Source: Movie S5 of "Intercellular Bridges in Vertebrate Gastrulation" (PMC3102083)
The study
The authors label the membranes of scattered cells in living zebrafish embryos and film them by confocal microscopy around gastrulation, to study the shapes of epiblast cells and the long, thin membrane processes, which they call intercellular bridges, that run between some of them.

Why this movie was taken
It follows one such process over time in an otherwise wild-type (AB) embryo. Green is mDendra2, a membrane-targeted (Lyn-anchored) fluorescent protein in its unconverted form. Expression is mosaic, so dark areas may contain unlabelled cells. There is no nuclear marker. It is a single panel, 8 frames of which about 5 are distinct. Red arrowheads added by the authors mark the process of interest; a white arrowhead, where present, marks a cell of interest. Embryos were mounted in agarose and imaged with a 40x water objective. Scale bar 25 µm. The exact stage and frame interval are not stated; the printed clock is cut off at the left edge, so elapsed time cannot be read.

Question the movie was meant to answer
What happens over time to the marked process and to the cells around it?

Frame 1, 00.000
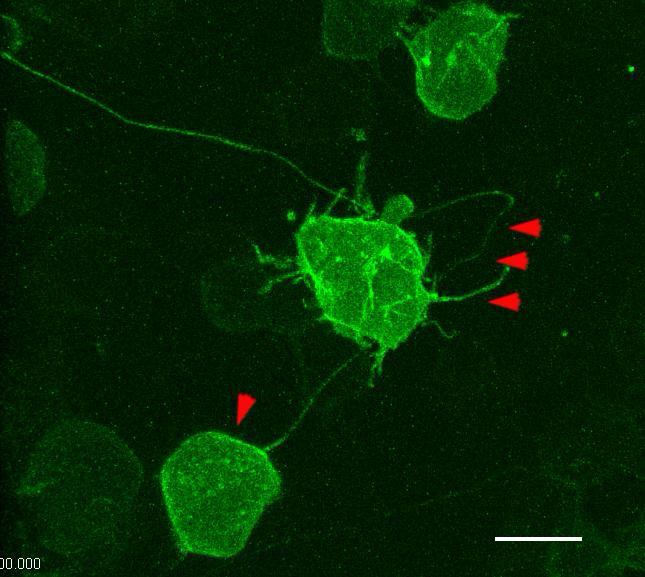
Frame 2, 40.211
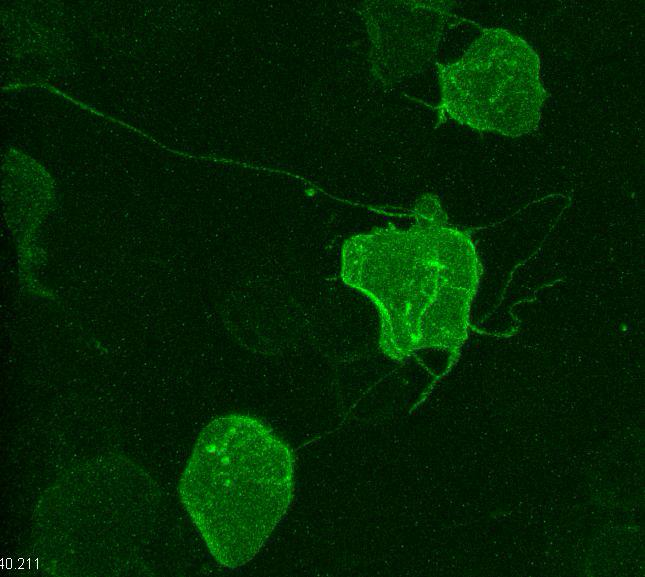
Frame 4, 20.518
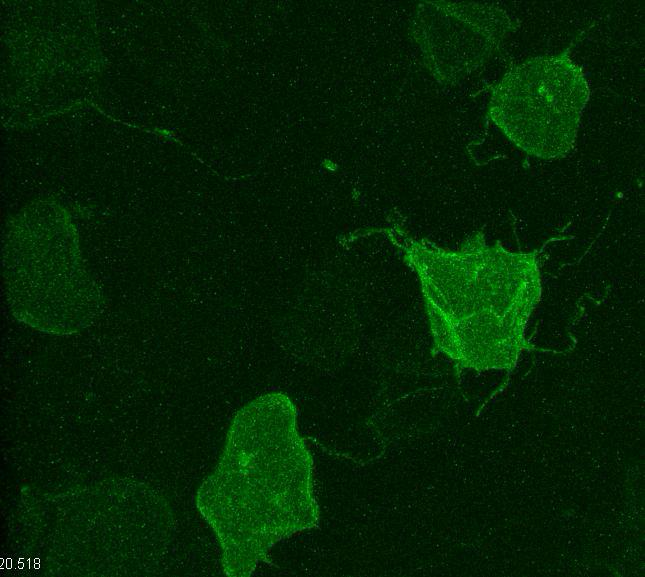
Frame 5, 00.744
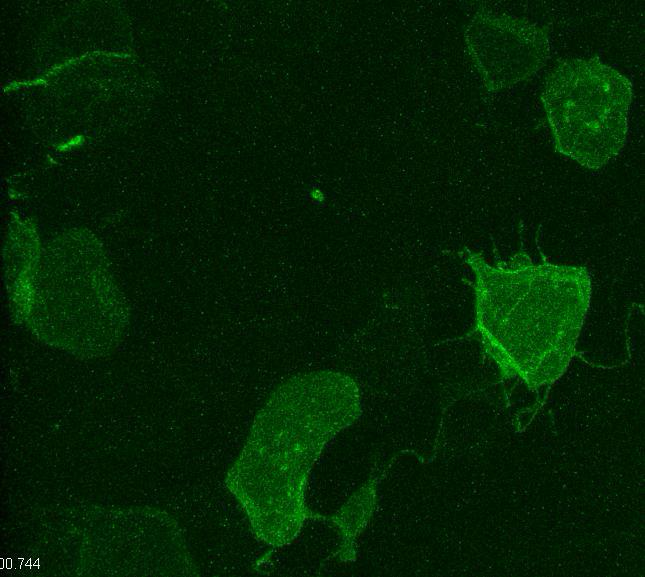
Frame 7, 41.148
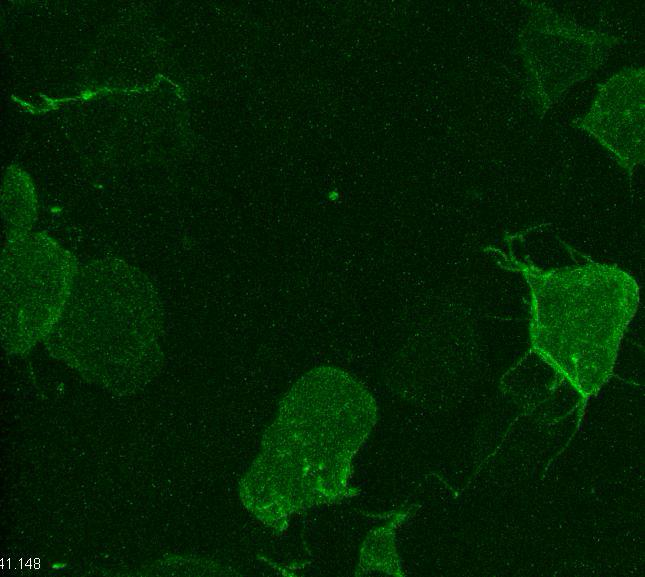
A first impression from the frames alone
The link's far end appears to shift from the smooth-edged cell to a small body, perhaps derived from that cell's corner. Frames: at 20.518 the link joins the side of the smooth-edged cell, and that cell has a protruding lower corner. At 00.744 the link instead ends on a spindle-shaped body, connected by a neck to the same region of the cell. At 41.148 the neck is interrupted and the body has branched and moved off. Inference: the body could be the corner drawn out into an anucleate fragment that took the link's anchorage, or a separate cell entering the imaged depth onto which the link was handed over. Either would mean that the bridge partner can change while the bridge persists. Sliding of the root over about 20 µm in one interval is otherwise unexplained, though the 20.518 link might not be the same strand.

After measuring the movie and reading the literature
A cell link later ends on a small body
In one fish embryo, once, a thin membrane link that had met the side of a smooth cell was next seen ending on a small spindle-shaped body tied to that cell by a short neck, and five images without depth or lineage labels cannot show whether the body is a piece of that cell or a separate cell.

The tests that would settle this finding cannot be run on this movie: it has no lineage label, nuclear marker or depth, and only five distinct images. The claim therefore rests on one event.

Zebrafish epiblast cells can stay joined by long membrane bridges. This movie was published to show one breaking as a migratory cell passes. The first reader noticed that a lower link, from a spiky cell to a smooth one, seemed to change where it ends.

That description holds. In frame 4 the link meets the side of the smooth cell. In frame 5 it ends on a spindle body, about 23 x 9 µm, tied to the same cell by a neck. Link and neck are well above random background paths. In the two earlier intervals the root moved about 4 µm within the cell's frame; here it moves 24-31 µm. The link can be traced without a gap in both frames, 60 and then 55 µm long, although its kink matches poorly (0.42). In frame 7 the neck is very faint or broken, and so is the link's hold on the body.

The meaning is open. Because link, body, neck and cell are in series in frame 5, no change of partner is required. I slightly favour a drawn-out piece of the smooth cell's margin, at about 45%. The neck is strong, the cell moves unlike the spiky one, and the body was not a visible rigid object outside the cell in frame 4. Several measurements do not help. Two unrelated cells match the body's brightness as well as the smooth cell does. The cell's area shows no clear loss. The body's motion is not specific to the link, and the corner stays on the cell, which goes against the idea that the corner itself was carried away.

A separate cell, or part of one from another depth or below the frame, is almost as likely, at about 40%. Movie S2 shows the danger: a strand crossing a cell later seems to end on it.

None of five other movies repeats it, though two are too short to test it. S3 has a bead on a strand, without a moving root.

The paper reports bridge fragmentation in this movie but not this body; Figures 1-3 and S1 do not show it. Membrane left by migrating gastrula cells is known as much smaller migrasomes, and tissue forces tear bridges. Seen: a shifted apparent end, once. Untested: origin, cause, detachment and partner exchange.

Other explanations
R1, about 40%: a separate labelled cell, or the tip of one from another depth or below the field, touching the smooth cell; the link was handed over, or always belonged to it and crossed the smooth cell in projection. For: body branched and continuing past the lower edge in frame 7; two other cells match its brightness; S2 shows a crossing strand that later seems to end on a cell; bright smooth cell would hide a dim strand. Against: firm neck, small area (about 14% of the smooth cell), nothing above near-background at much of the back-shifted position in frame 4, though a deformable or incoming cell escapes this test.
R2, about 7%: a different strand in frame 5. For: kink match 0.42. Against: gap-free trace of similar length and course.
R3, about 5%: unequal division. S1 and S4 show bridge-bearing divisions with daughters of similar size, unlike this body.
Remainder: other. Noise, saturation and duplicate frames are excluded for body and neck, but not for the faint frame-7 gaps.

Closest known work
PMC3102083 (opened, read in full): nearest; same movie, bridge breakdown by a migratory cell. Left as new: the small body and neck at the link's far end, and the 24-31 µm jump of its apparent root.
PMC10698254 (opened, passages): migrasomes, membrane vesicles left on retraction fibres, including in zebrafish gastrulation; given as 0.5-3 µm, far smaller than 23 x 9 µm, and not at the end of an intercellular bridge.
PMC8034978 (opened, passages): tissue forces tear open persistent cytokinetic bridges in rab25 mutant zebrafish EVL; similar mechanics, different tissue and outcome, no fragment holding the bridge.
PMC9314668 and PMC11081009: search results only, not opened. Ten title-and-abstract searches of open PMC found no bridge ending on a fragment of its partner; that is a limited search.

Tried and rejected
Brightness as a lineage test: rejected, two other cells match. Area budget: rejected, cell area varies as much without an event. Body moving with the link: not specific, an unrelated cell moves alike. Single drift correction: rejected, layers move differently; correcting by the smooth cell or its corner puts the body 99-100% outside the frame-4 cell on background, so it did not pre-exist there as a visible object. Nuclear size from S1: segmentation merged nuclei. Strand emerging beyond the smooth cell in frames 2 and 4: inconclusive. My earlier reading that the S3 bead was free at frame 17: withdrawn, it is still beside the strand to frame 19.

